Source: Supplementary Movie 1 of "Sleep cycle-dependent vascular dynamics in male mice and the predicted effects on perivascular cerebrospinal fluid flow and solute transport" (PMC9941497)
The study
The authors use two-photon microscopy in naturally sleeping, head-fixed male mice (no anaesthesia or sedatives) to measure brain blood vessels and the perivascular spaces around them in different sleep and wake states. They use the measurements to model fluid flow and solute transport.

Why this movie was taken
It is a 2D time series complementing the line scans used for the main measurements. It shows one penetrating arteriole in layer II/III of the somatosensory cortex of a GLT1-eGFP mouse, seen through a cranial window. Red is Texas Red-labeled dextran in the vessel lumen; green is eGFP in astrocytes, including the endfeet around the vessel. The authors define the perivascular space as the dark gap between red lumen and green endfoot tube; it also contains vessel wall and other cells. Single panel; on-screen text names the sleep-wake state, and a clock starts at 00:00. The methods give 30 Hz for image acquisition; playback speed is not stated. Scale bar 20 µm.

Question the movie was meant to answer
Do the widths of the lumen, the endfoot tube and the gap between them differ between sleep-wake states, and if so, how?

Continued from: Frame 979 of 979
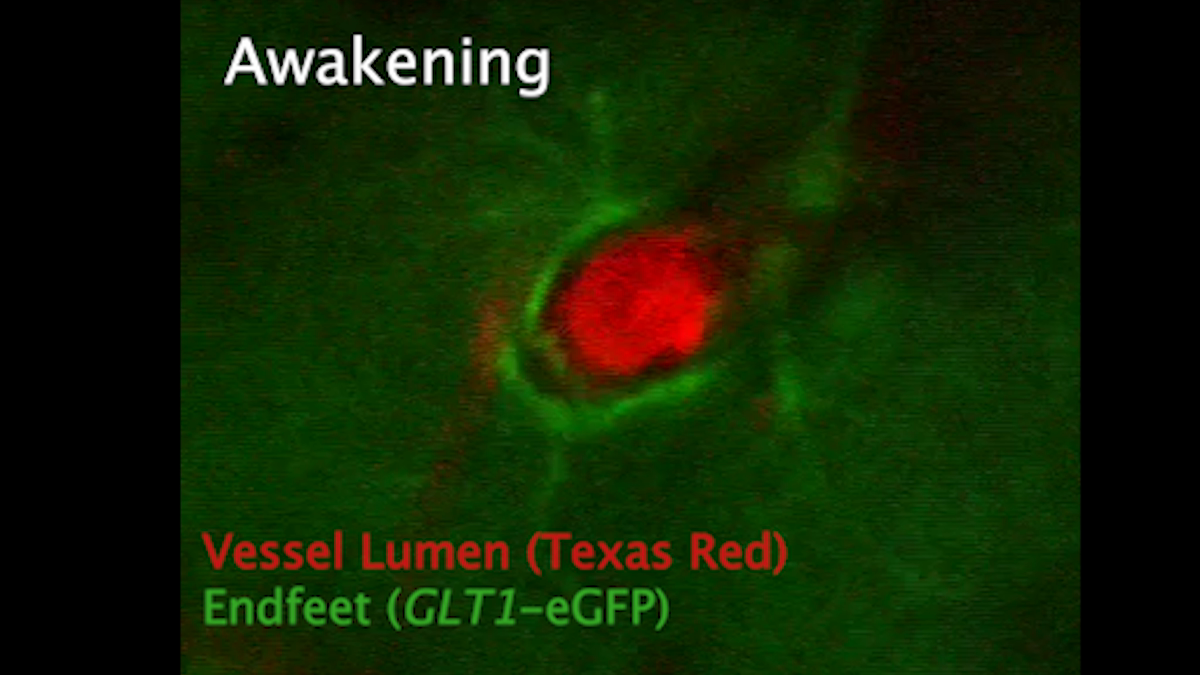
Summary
Smooth muscle sets the arteriole's calibre. The surrounding endfoot tube yields to it, but not fully at every speed, so the gap between them, which also contains vessel wall, changes as the vessel does.

In quiet wakefulness the lumen's short axis was about 14 µm, widening to 15.4 µm at 9–10 s as NREM was labelled. During NREM it swung irregularly over seconds: narrow (12–13 µm) near 14.6, 19.6, 27.8, 29.8 and 31.4 s, and wide (about 15.5 µm) near 21, 24.5 and 26 s. A sustained dilation began near 33 s and climbed through the intermediate state (about 38–48 s) to 16–16.5 µm in REM, where the profile was roughly 60% larger than in quiet wakefulness; brief partial constrictions occurred near 58, 77, 85 and 88 s. The endfoot tube widened by about 2 µm and the gap on the well-defined flank thinned. About 0.4 s after the awakening label (92.6 s) the lumen began to constrict, reaching 14 µm within a second and about 12 µm by the end, while the endfeet followed incompletely and the gap reopened.

Falling, then returning, noradrenaline could drive this sequence, but neither it nor fluid flow was measured. The tissue also drifted toward the well-defined flank by about 2 µm by REM and partly returned; widths are unaffected by this, but depth shifts may exaggerate some changes.

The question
The movie answers this for one vessel: widths differ between states. In NREM the lumen fluctuates on both sides of its waking value (frames 147, 197, 245, 299), and the gap varies inversely. In the intermediate state it rises steadily (387–479), and in REM it is widest, above the NREM peaks by about 1 µm (517–921). Across the short axis the endfoot tube is about 19.5 µm in wakefulness, 19–20.7 in NREM, 21 in the intermediate state, 21.8 in REM and 18.5 after awakening. On the well-defined flank the gap is about 2.2 µm in wakefulness, 1.8–2.6 in NREM, 1.8 in the intermediate state, 1.5 in REM and 2.6–2.7 after awakening (959–979). At the lower corner it stays near 3 µm in wakefulness and REM.

After awakening the lumen is narrower than in quiet wakefulness and matches the deepest NREM constriction. One vessel, one sleep episode, an incomplete endfoot border and depth shifts prevent a general or precise answer.

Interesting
1. The tube follows about half of the fast swings in NREM, but nearly all of the slow dilation from quiet wakefulness to REM along the short axis. Neuropil on opposite sides also moves outward by about 1 µm. Compliant tissue may yield more to slow loading, so fast vasomotion would pump the gap better than sustained dilation. In other work, tissue around dilating arterioles is displaced by 20–80% of the wall movement (PMC7441569). I am fairly confident of the pattern here but not of its cause; imposing dilations of different speeds while imaging a tracer in cerebrospinal fluid would test it.

2. The sustained dilation begins near 33 s, about 5 s before the intermediate-state label and 15 s before REM. In other work, noradrenaline starts falling about 40 s before REM (PMC9099715), so vascular tone may track a gradual arousal change that precedes scored transitions. My confidence is low to moderate, because the onset could be another NREM swing. Many transitions recorded with a noradrenaline sensor and EEG would test this.

3. Dextran in the slanting stretch strengthens during REM and dims on waking, neighbouring astrocytic profiles fade and return, and eGFP across the field dims by about a quarter and largely recovers. Recovery rules out simple bleaching. A connected segment may dilate while more blood overhead absorbs light, or the section may change depth. I am confident of the change but unsure of its cause. Rapid three-dimensional imaging, with tissue landmarks to track displacement, would separate these explanations.

